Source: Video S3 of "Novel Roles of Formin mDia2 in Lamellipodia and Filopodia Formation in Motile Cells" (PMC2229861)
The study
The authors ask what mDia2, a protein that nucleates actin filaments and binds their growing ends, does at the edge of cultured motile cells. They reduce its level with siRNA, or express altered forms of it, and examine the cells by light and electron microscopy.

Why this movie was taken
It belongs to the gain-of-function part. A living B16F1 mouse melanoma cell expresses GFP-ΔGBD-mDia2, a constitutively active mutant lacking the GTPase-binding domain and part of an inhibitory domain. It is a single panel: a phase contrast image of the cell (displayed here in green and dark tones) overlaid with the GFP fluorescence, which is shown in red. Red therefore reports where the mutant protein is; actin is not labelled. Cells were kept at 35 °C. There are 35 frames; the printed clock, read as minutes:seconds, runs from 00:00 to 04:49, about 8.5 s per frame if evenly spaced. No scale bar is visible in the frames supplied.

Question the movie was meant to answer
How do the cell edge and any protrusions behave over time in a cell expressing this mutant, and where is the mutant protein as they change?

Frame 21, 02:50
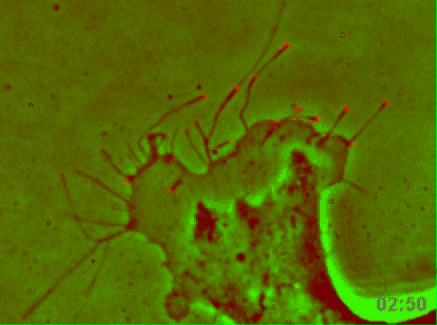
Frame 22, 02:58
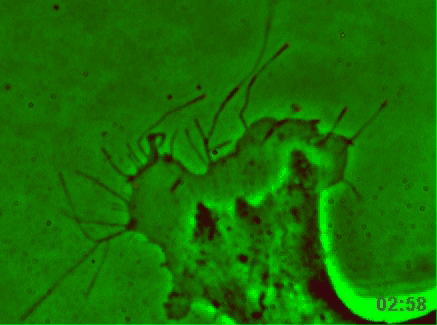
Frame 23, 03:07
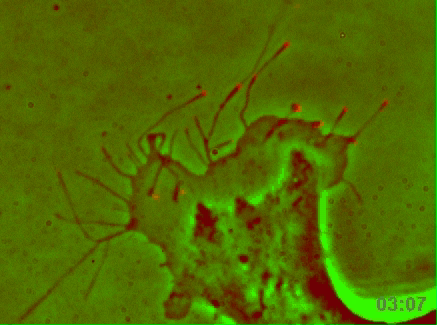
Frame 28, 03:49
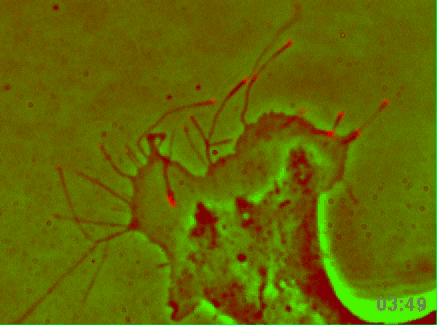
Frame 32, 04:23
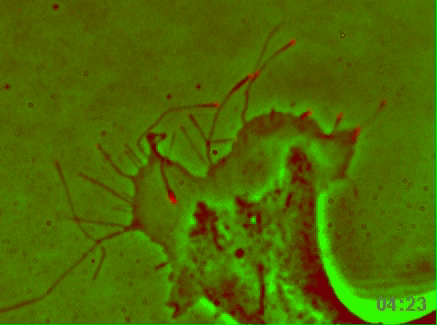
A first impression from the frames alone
Two formin-tipped rods meet end to tip but finish with both formin ends together. Frames show the free rod's unmarked end at the pivoted rod's mutant end at 03:15, the rods in line by 03:24, and one elongated mutant patch at the inner end by 03:32. Simple end-to-tail annealing would leave one mutant spot mid-rod. Coalescence of the spots instead requires the rods to slide or swing until their marked ends register (inference). Fascin-like crosslinking favours parallel bundles (established), but a barbed-end-directed motor or formin clustering could also bring the ends together. The joining is in the notes; the need for end registration is the added point.

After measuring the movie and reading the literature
Two stalked cell spikes join, then tips merge
In one cell, one pair of club-ended spikes that appear to share a root came together side by side within about 17 seconds, and the elongated formin mark at their end shrank to a single spot over the next 80 seconds; this looks like known spike fusion, and what drives it was not tested.

First, the limits. This is one pair of spikes in one cell, filmed every 8.5 s, without an actin label or depth. Membrane fusion, filament direction and the force that moved the ends could not be tested.

Active mDia2 gives this melanoma cell long, floppy filopodia with a thin stalk, a thick end and mutant formin at the tip. The first reader saw a free rod meet a pivoting rod end to tip, yet finish with both formin ends together, and inferred active registration.

The encounter is there. At 03:07 two red-tipped clubs lie over the lamella. At 03:15 the rear of one touches the other just behind its tip, with formin spots 1.8 µm apart. At 03:24 both thick ends are in line on one stalk. But the rod was probably not free: a faint stalk leads to the shared root, and the paper's electron micrographs show just such stalked clubs. Joined-stalk darkness fits two stalks side by side, though one single-stalk value is poor. Bundles sharing a root already point the same way, so a parallel outcome needs no selection.

The spots did not merge at once. Two peaks 0.9 µm apart remain at 03:32. Patch length then falls steadily, rho -0.98 over 11 frames, while two reference tips show no trend; it reaches the single-spot range only in the last two frames.

Some measurements do not fit a clean merger. A two-spot fit of fixed width never reaches zero separation, and a faint rear tail persists. Signal jumps 1.8-fold as the pair joins. It then falls 37%, between the losses of two reference tips, 15% and 52%. Edge positions depend on a threshold that rises with the peak. So convergence of two spots is about even odds; loss of the rear spot is the main rival. If it is convergence, unequal growth of two bundles suffices; a motor or clustering is possible but untested.

Registration is not a rule here. Of three spot pairs measured, two close and one stays about 5 µm apart throughout. None of the three other movies able to show it does so.

The source paper says these filopodia fuse into larger clubs and move dorsally, and Fig S5 shows tip dots merging. Zipper-like bundle fusion is known elsewhere. What remains new is small: in 1 dorsal pair, the formin patch compacts over about 80 s after joining.

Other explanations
1. Free rod annealing end to tail. Against: stalk in frame 23 and link in frames 18-22, though faint. 7%.

2. Active end registration by a motor, formin clustering or overlap-maximising crosslinkers. For: patch shortens after contact. Against: 1 of 3 spot pairs does not register; a mid-shaft spot stays about 44-48 px (5.1-5.6 µm) behind the upper filopodium's tip. That pair is far apart, so a short-range effect is not excluded. No perturbation was available. 10%.

3. The rear spot disperses or bleaches, leaving the front or middle. For: faint rear tail in frames 33-35, and patch loss (37%) exceeding one reference (15%). Against: it is less than another reference (52%), and the peak brightens from about 100 to 117-127. 25%.

4. Overlap only in projection. For: no z-stack. Against: the two stay in line for all 11 frames 25-35 after swinging freely before. 12%.

5. Tilt or bending foreshortens the end. Against uniform tilt: distance from root to front edge falls only about 6% while patch length halves. Local bending of the end is not excluded. 15% as a contributor.

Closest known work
PMC2229861 (source; opened) is nearest: same cell and construct, fusion of filopodia with merging tip dots (S5) and dorsal translocation. Left as new: only that in 1 dorsal pair the formin patch is still elongated on joining and compacts over about 80 s.

PMC7296148 (opened): actin bundles merge like a zipper over seconds, tips interlinking first. Differs: embedded bundles, no formin, opposite order.

PMC2910478 (opened): fusion of lateral filopodia in B16F1; no formin marker.

PMC8319318 (opened): anillin slides filaments to maximise overlap in vitro; an analogy only.

PMC10047565 (opened): active mDia2 at filopodial tips in B16-F1; no matching fusion passage.

Svitkina 2003: the id tried, PMC2172658 (from memory), is not in the open collection.

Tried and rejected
Free rod annealing: disfavoured by the stalk and by the EM of stalked clubs. Single patch at 03:32: rejected. Antiparallel joining: no support. General focus change as the cause of shortening: not supported, since two reference tips show no trend. Uniform tilt alone: rejected. Obligatory registration: 1 of 3 pairs against.

The second closing pair (frames 21-35, 21.6 px to one resolved spot) closes mainly because one tip advances obliquely into another filopodium's mid-shaft spot; weak support.

Measurement failures: automatic mid-spot tracking jumped to another spot in frames 15 and 24-32 (a check positions used for those later frames); channel registration gave meaningless shifts and was discarded; additive-noise resampling in a check gives intervals that are too narrow; the earlier-used stalk window in frames 18-22 partly included the rod.

